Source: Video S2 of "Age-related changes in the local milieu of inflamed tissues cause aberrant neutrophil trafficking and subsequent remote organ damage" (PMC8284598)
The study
The authors use confocal intravital microscopy in living, anaesthetised young (2-4 months) and aged mice to ask whether age affects how neutrophils interact with and cross the walls of small veins in inflamed tissue.

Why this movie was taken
It shows a post-capillary venule in the exteriorised cremaster muscle of an aged Lyz2-EGFP-ki mouse, inflamed by local injection of IL-1β (label: 2 hours). Green: neutrophils (bright GFP). Magenta: endothelial cell (EC) junctions, stained in vivo with an AF555-anti-CD31 antibody. By the methods, z-stacks were taken at 1 min intervals and are shown as a half vessel cut lengthwise, so that cells on the luminal side can be seen. According to the legend, a single neutrophil was isolated from the others with a software surface tool for clarity. The printed clock runs from 00:01 to 00:46, read as h:min (the legend gives a 45 min time frame). Scale bar 20 µm in the opening and closing views; it may differ in any close-up.

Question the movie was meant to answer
How do neutrophils, and the isolated neutrophil in particular, move relative to the endothelium of an inflamed venule in an aged mouse?

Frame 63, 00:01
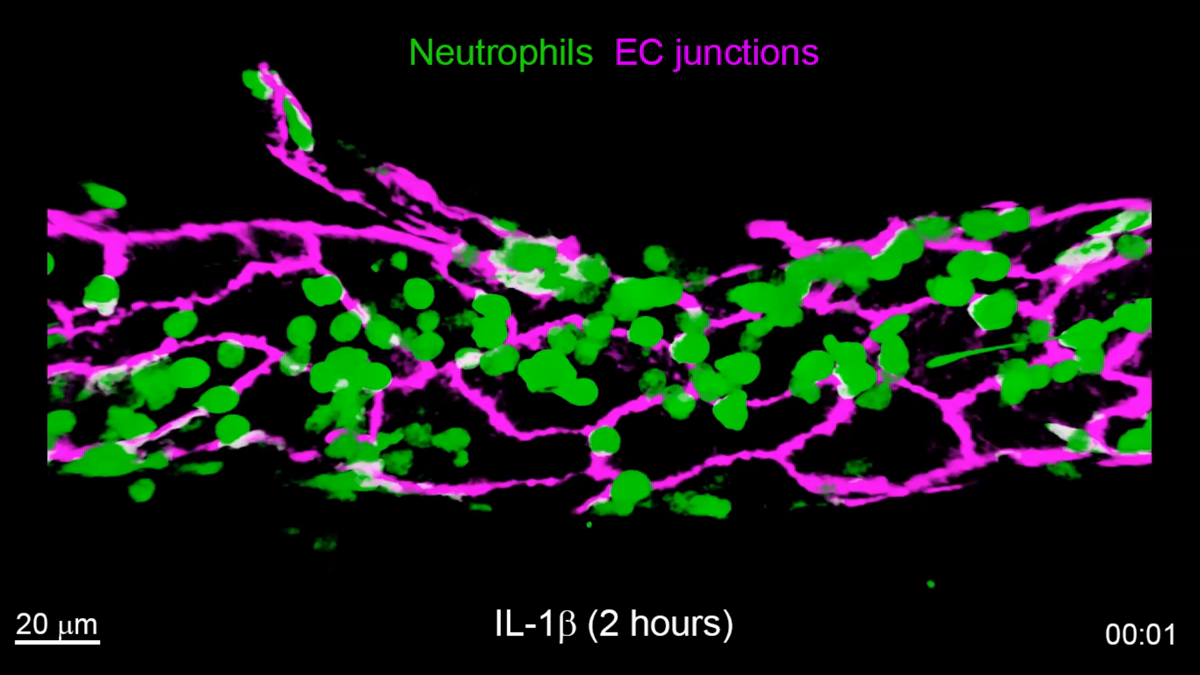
A post-capillary venule is recruiting neutrophils two hours into IL-1β inflammation. Its endothelial cells form a thin tube sealed at their borders, where anti-CD31 outlines elongated, interlocking cells; their bodies are unlabelled, so the dark areas between borders are endothelium, not holes. From other work, IL-1β makes endothelium display selectins, ICAM-1 and chemokines. Neutrophils roll, arrest through β2 integrins, crawl along the lumen and usually squeeze out between endothelial cells, then pass pericytes and basement membrane. This exit is normally one-way: in TNF-inflamed cremaster venules, CXCL2 held at junctions by ACKR1 keeps it so (PMC6303217). The experiment asks whether ageing disturbs that direction, so that a neutrophil entering a junction might hesitate or turn back.

Recruitment is already well advanced: many GFP-bright neutrophils crowd the cut-open wall along its whole visible length, singly and in small clusters. Most are rounded and others elongated or lobed, and many lie on or beside CD31-marked borders, suggesting adhesion and perhaps early junctional entry. Overlap with CD31 cannot by itself show that a cell is crossing, because depth is compressed in this view. A few neutrophils lie at or just outside the venule's outline and have probably already left. One frame gives no direction of travel, and the neutrophil to be followed has not yet been isolated.

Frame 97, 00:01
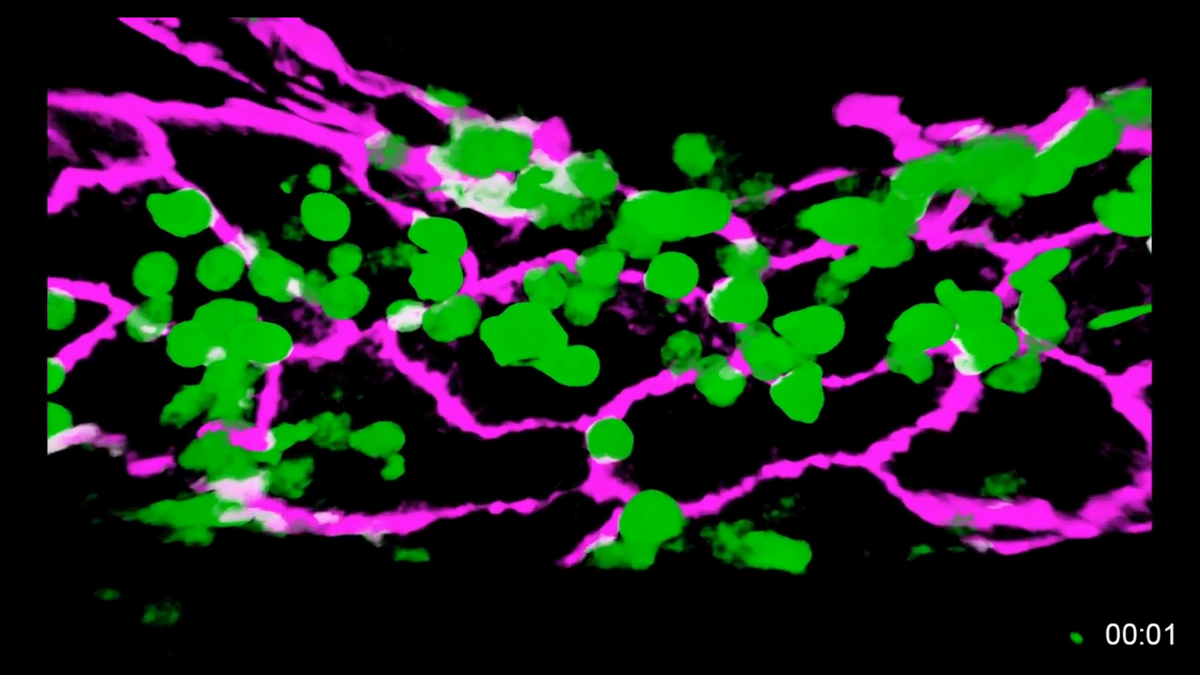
The neutrophils and endothelium have not changed: the clock still reads 00:01, and the cells keep the same shapes and neighbours while the view closes in on the middle of the venule. No crawling, crossing or return can be read from this interval.

The closer view does show where neutrophils are positioned before the sequence runs. Several sit on CD31-marked borders, and one rounded cell in the lower part of the wall covers a point where borders meet. In other inflamed venules, neutrophils often cross at or near such multicellular corners, so this one may be poised to enter, but it could equally be only adherent above the junction. Other neutrophils touch one another in clusters, which makes it hard to assign a border contact to one cell; isolating a single neutrophil should help. The overlap signal needs extra caution because neutrophils also carry CD31, so some of it may be antibody on the leukocytes themselves.

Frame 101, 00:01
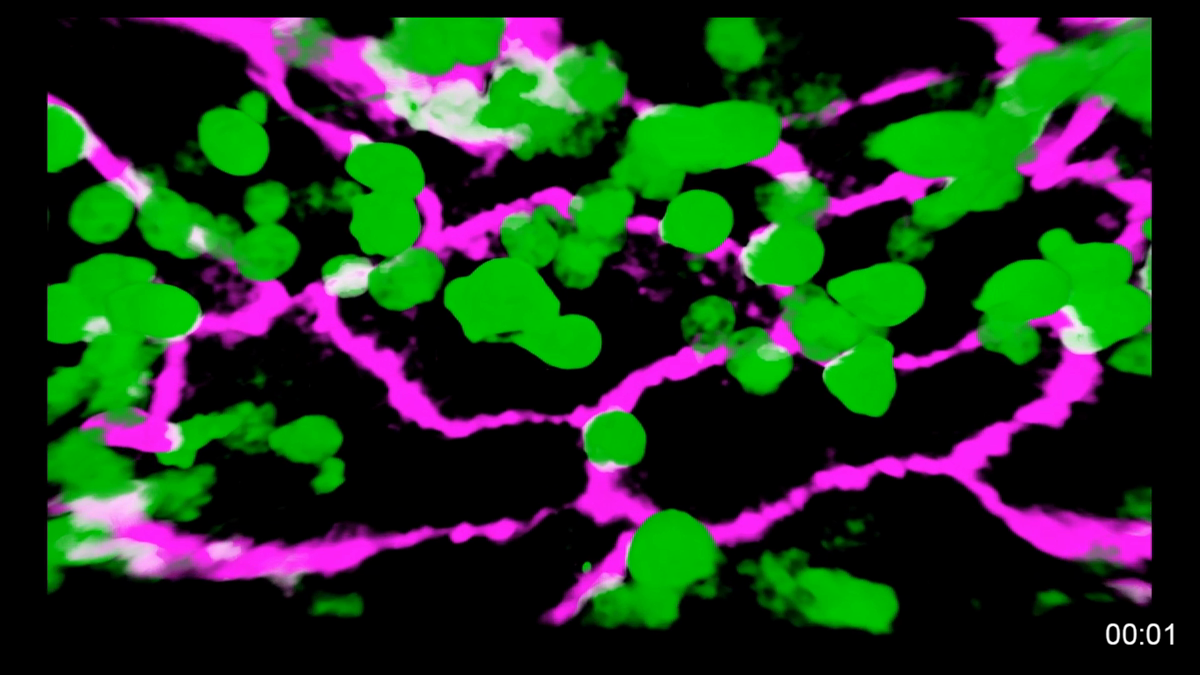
The neutrophils and endothelium are still at the same instant: the clock stays at 00:01, and cells and CD31-marked borders keep their arrangement as the view closes in, so there is still no evidence of crawling, crossing or return.

The rounded neutrophil at the lower corner between endothelial cells is now easier to judge. CD31 overlaps only its rim, and the border runs up to it on either side without a visible gap. This fits a cell resting on the junction or just starting to enter it, but it cannot separate the two. Just below, a bright, smooth neutrophil adjoins a dimmer, textured GFP-positive body across the border. That could be one cell partway through the wall or two cells at different depths. Some dim cells may not be neutrophils at all, since Lyz2-EGFP is also expressed, more weakly, in monocytes and macrophages.

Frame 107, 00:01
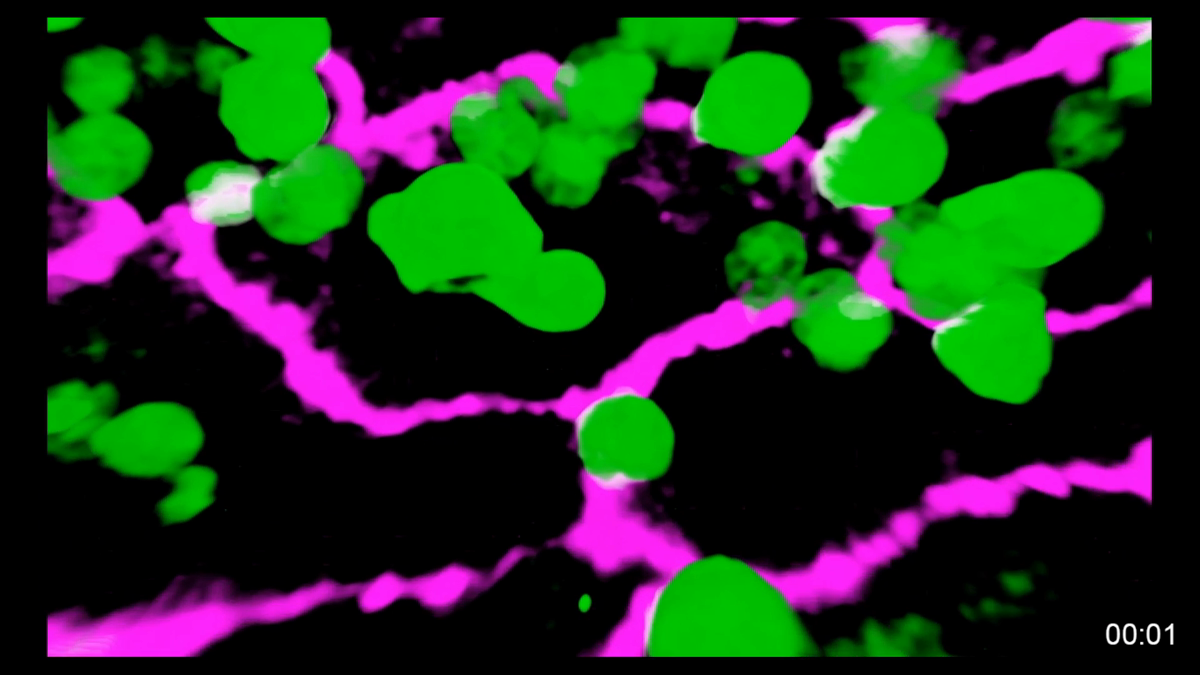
The neutrophils and endothelium are still at the same instant. The clock reads 00:01 and every cell keeps its shape and its place on the CD31-marked borders while the view closes in, so this interval adds no crawling, crossing or return.

The closer view separates two kinds of position. A large neutrophil with a rounded lobe, or two touching cells, lies over the unlabelled body of one endothelial cell, away from its borders. It is probably attached to the luminal surface, where from other work neutrophils crawl in search of a junction. The round cell at the lower corner, and several others along the upper borders, already touch junctions, with CD31 overlap confined to a rim, crescent or small patch. The border shows no obvious ring-like opening around the corner cell, of the kind seen around crossing neutrophils in other studies, although the cell itself could hide one. Whether it enters, stays or moves off depends on the later time points.

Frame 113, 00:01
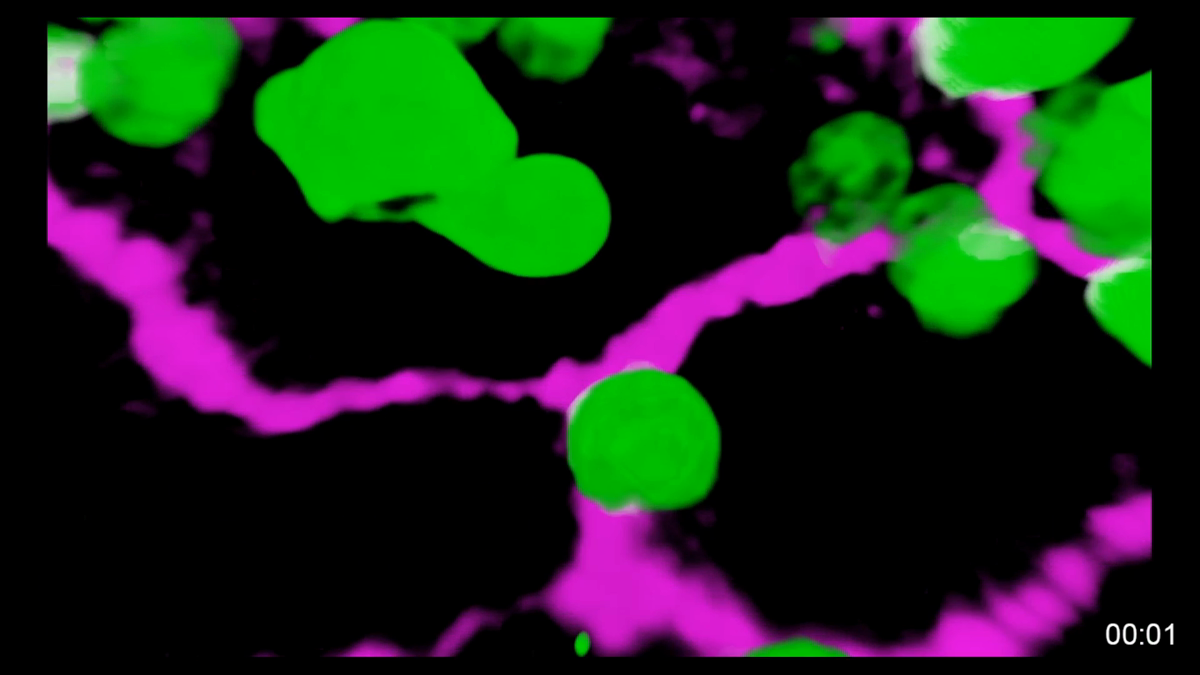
The neutrophils and endothelium are still at the same instant: the clock stays at 00:01, and cells and borders keep their arrangement as the view closes in further. The CD31 signal dims slightly and evenly along all borders, which points to a display change rather than junctions losing CD31 or opening.

The rounded neutrophil now sits near the centre of the view, making it the likely candidate for isolation. It covers a corner where three endothelial borders converge, and CD31 overlaps its rim only where borders reach it. It shows no visible leading protrusion or trailing tail, the polarised shape that crawling neutrophils usually have, so it is probably paused, though a protrusion could be hidden beneath it in the junction. The borders themselves vary from narrow to broad, perhaps because neighbouring endothelial cells overlap more in some places or the junction is tilted, so a broad stretch need not mean a loosened junction.

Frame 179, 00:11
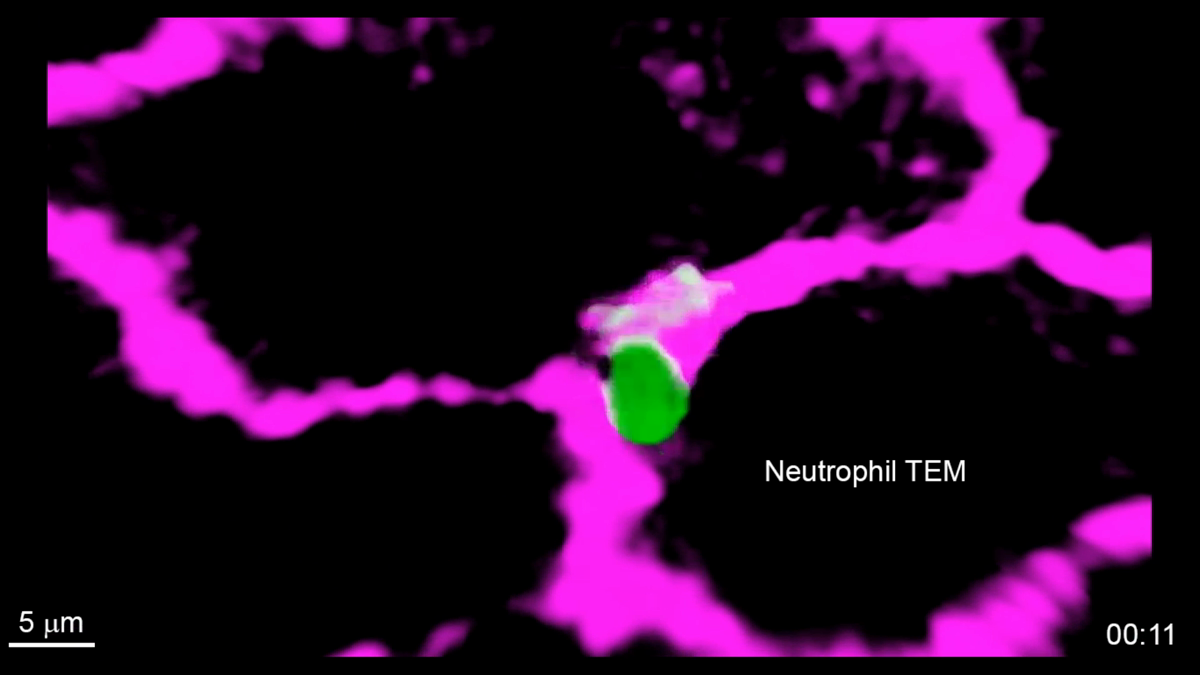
The isolated neutrophil at the endothelial corner, the one picked out earlier, begins to cross the wall. It is rounded and luminal at first, about 9 µm across. By 00:05 a distinct CD31-overlapping cap has formed on its upper side, and by 00:08 this has become a broad lobe along the upper border while the bare luminal body has shrunk to about 6 µm. The lobe grows as the body shrinks, which fits a cell squeezing through the junction, probably driven by actin at its front and contraction at its rear. The authors label it transendothelial migration (TEM).

From about 00:08 to 00:11 the same image is held while the clock runs on, so nothing further about the cell's progress can be read. At 00:11 the lobe turns patchy and the body looks smaller only because the neutrophil is being faded from the display. The fading begins to uncover a small dark gap in CD31 beside the cell, which may be part of the pore. Neighbouring borders stay continuous, so the opening is local. Movement so far is outward, with no return. The other neutrophils were removed digitally; they did not leave.

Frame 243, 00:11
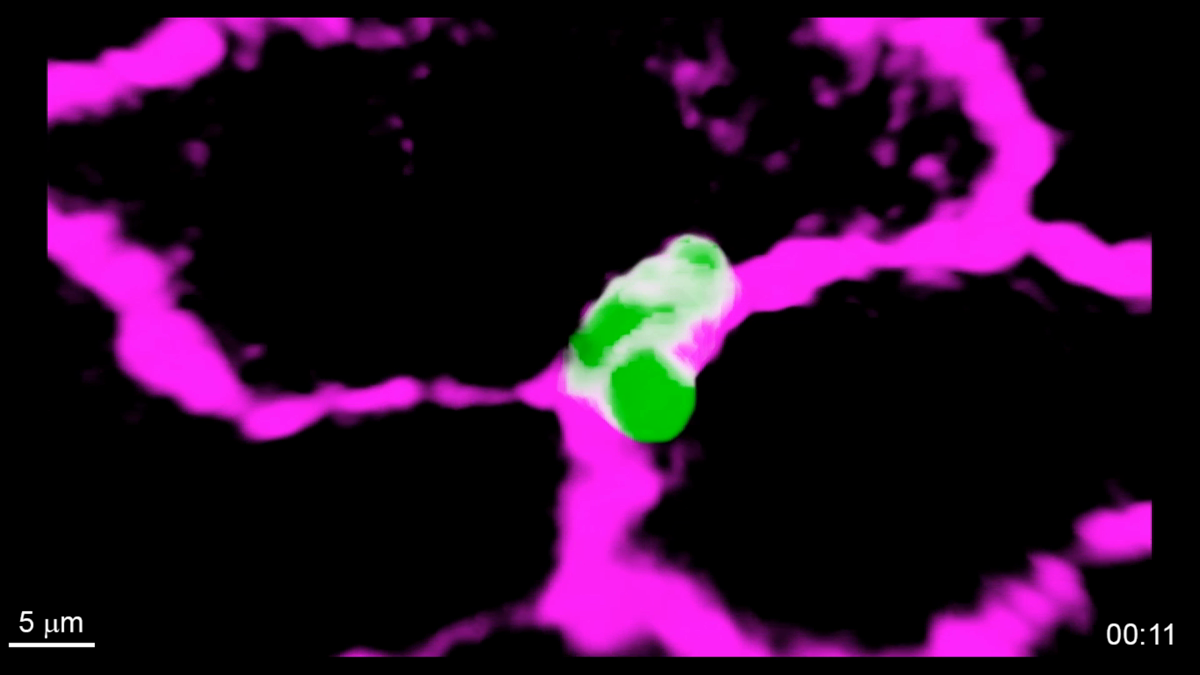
The neutrophil is crossing through a discrete opening at the endothelial corner, which the authors label the entry pore. With the neutrophil hidden for display, CD31 shows a dark gap about 3-4 µm across between intact border stumps, with a looser mesh holding smaller gaps above it. Far narrower than the rounded cell seen earlier, this gap would force it to deform. From other work, endothelial cells help by parting VE-cadherin contacts and delivering CD31-bearing membrane around the leukocyte.

Restored, the neutrophil straddles the pore. Four new stacks then pass while the clock still reads 00:11, as the changing CD31 fragments also show. In the first, the luminal body swells from about 6 to 6.7 µm, a brief rebound toward the lumen; over the next three it falls to about 5 µm while bare GFP emerges on the far lobe. The whole footprint barely changes, so volume is being shifted between the two parts. The net direction is still outward, with more of the cell probably spreading beneath endothelium.

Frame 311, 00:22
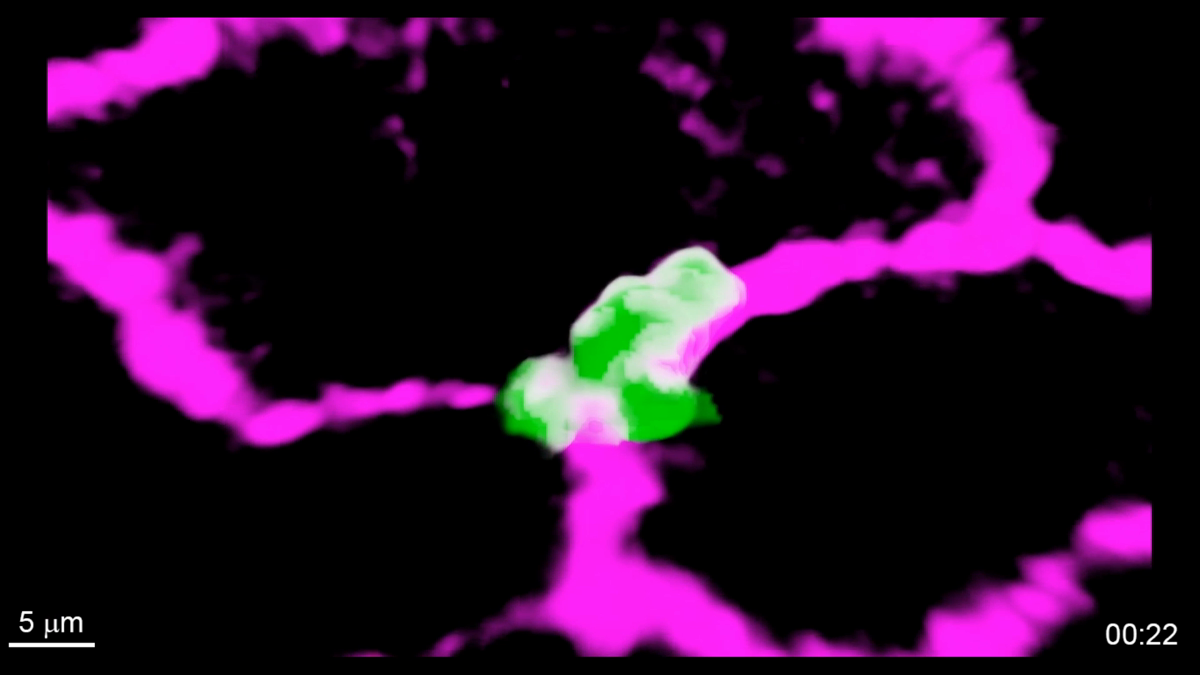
The neutrophil spreads within the endothelial junction without completing its exit, so its outward progress becomes uncertain. Its smooth luminal body shrinks to about 3.5 µm by 00:12, then regains about 5 µm by 00:15 and stays near that size to 00:19. Some cell volume may be shifting back toward the lumen, although a turn in shape could look similar.

Meanwhile the neutrophil opens a second front. A small bulge appears over the neighbouring thin border by 00:12, grows, and becomes a tapered protrusion about 5 µm long at 00:16. It withdraws at 00:17, a finer tip reappears at 00:18, and a broader lobe occupies that place at 00:20. Breaks of about 1 µm come and go in the CD31 of the thin border just ahead of these protrusions, so this junction may be opening too. Such repeated extension and withdrawal suggests actin-driven probing, perhaps with weak or conflicting chemokine guidance. CD31 overlap cannot place the lobe above or below endothelium.

By 00:20 the cell's footprint has grown by about a quarter, the luminal body has flattened and gained a pointed edge, and the upper lobe remains anchored along its border. There is no clear re-entry into the lumen. The image is then held while the clock runs to 00:22, so this stretch cannot show that the cell was still.

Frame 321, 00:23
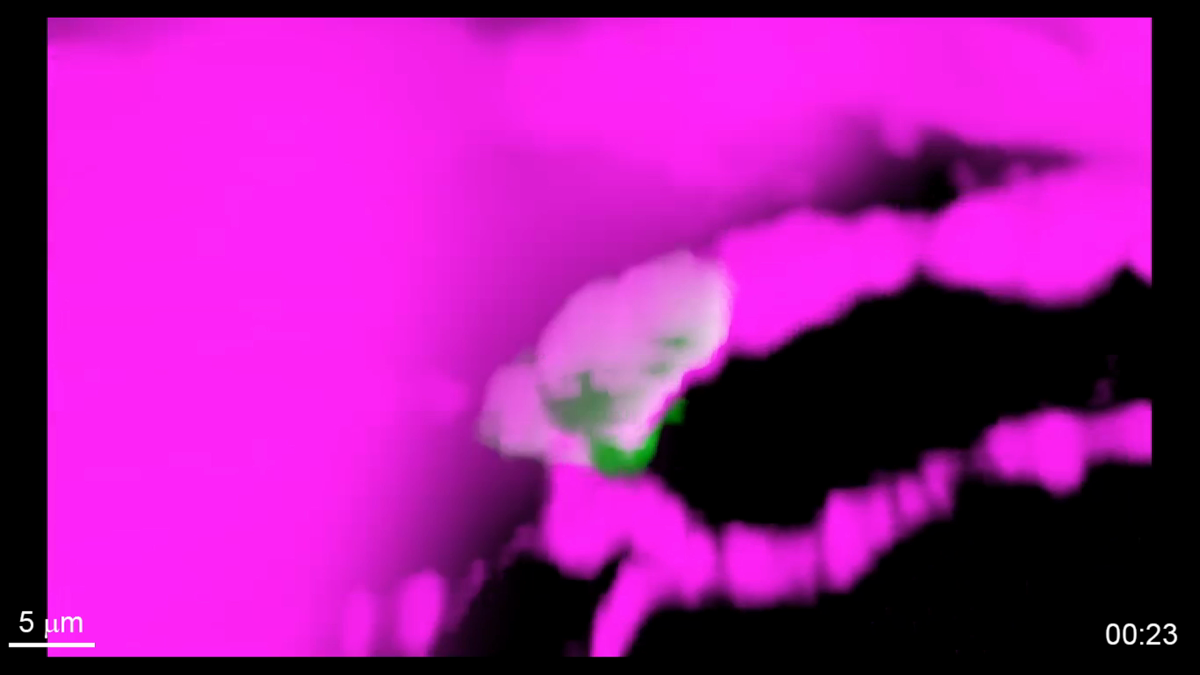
The neutrophil is still shown lodged in the endothelial corner, and no outward or return step can be read here. Although the clock reaches 00:23, the cell and its surrounding CD31 specks are the same image held since 00:20. The unchanged lobes and body therefore do not show that it has stopped probing; only the view begins to turn.

The endothelium has not suddenly gained CD31. The broad CD31 sheet is probably another part of the curved venule wall coming between the viewer and the cell, so the neutrophil's paler look and smaller area of bare GFP are not evidence that it has slipped beneath the endothelium. The more oblique view still shows bare GFP projecting about 2 µm past the CD31-marked corner, so the cell probably still spans the junction. A side or tissue-facing view should show how much of it lies outside.

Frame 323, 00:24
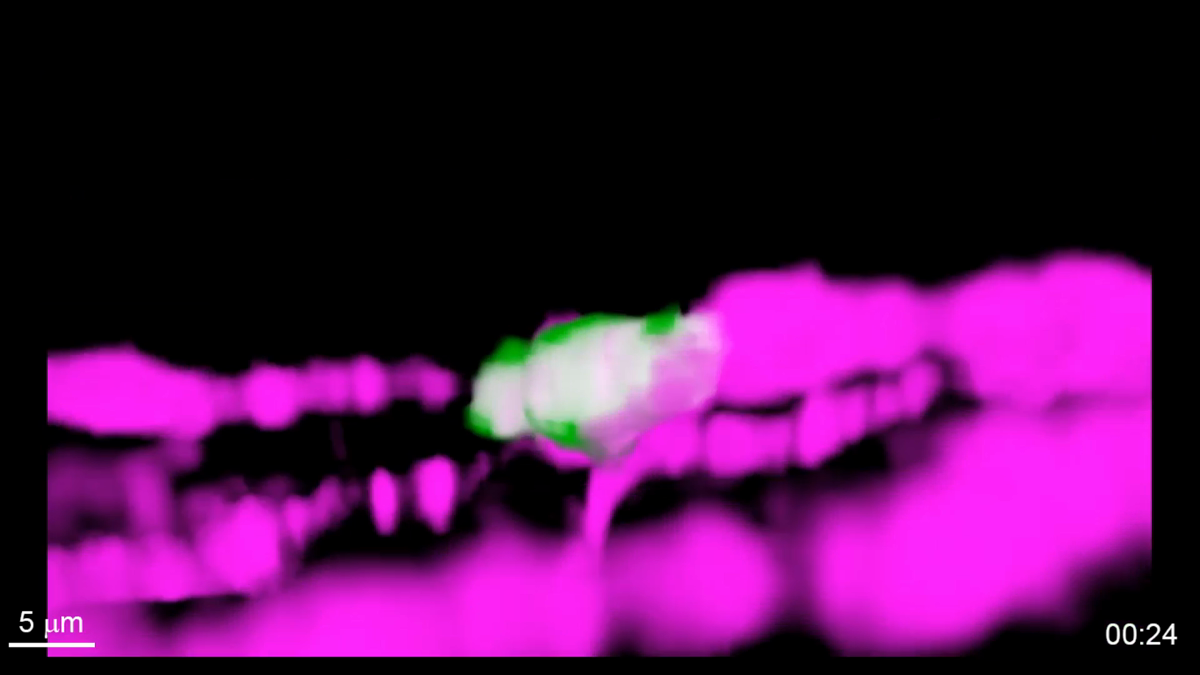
The neutrophil remains wedged in the endothelial junction, and no step can be judged between 00:23 and 00:24 because the same image is being turned while the clock advances. Its upper lobe, side lobe and smooth body keep their arrangement while the view swings toward the edge of the wall, and its length stays near 15 µm, so its flatter outline comes from the turn and not from spreading. As the broad CD31 sheet moves off the cell, its GFP brightens again, confirming that another part of the venule wall was in front of it.

Seen nearly edge-on, the neutrophil lies in line with the CD31-marked border. Its middle overlaps CD31, and bare GFP shows along both its upper and lower edges. That fits a cell held within the wall with surface exposed on both faces, but depth blur and CD31 on the neutrophil itself could give a similar picture. This angle does not yet show which face is luminal, so how much of the cell has left is still open.

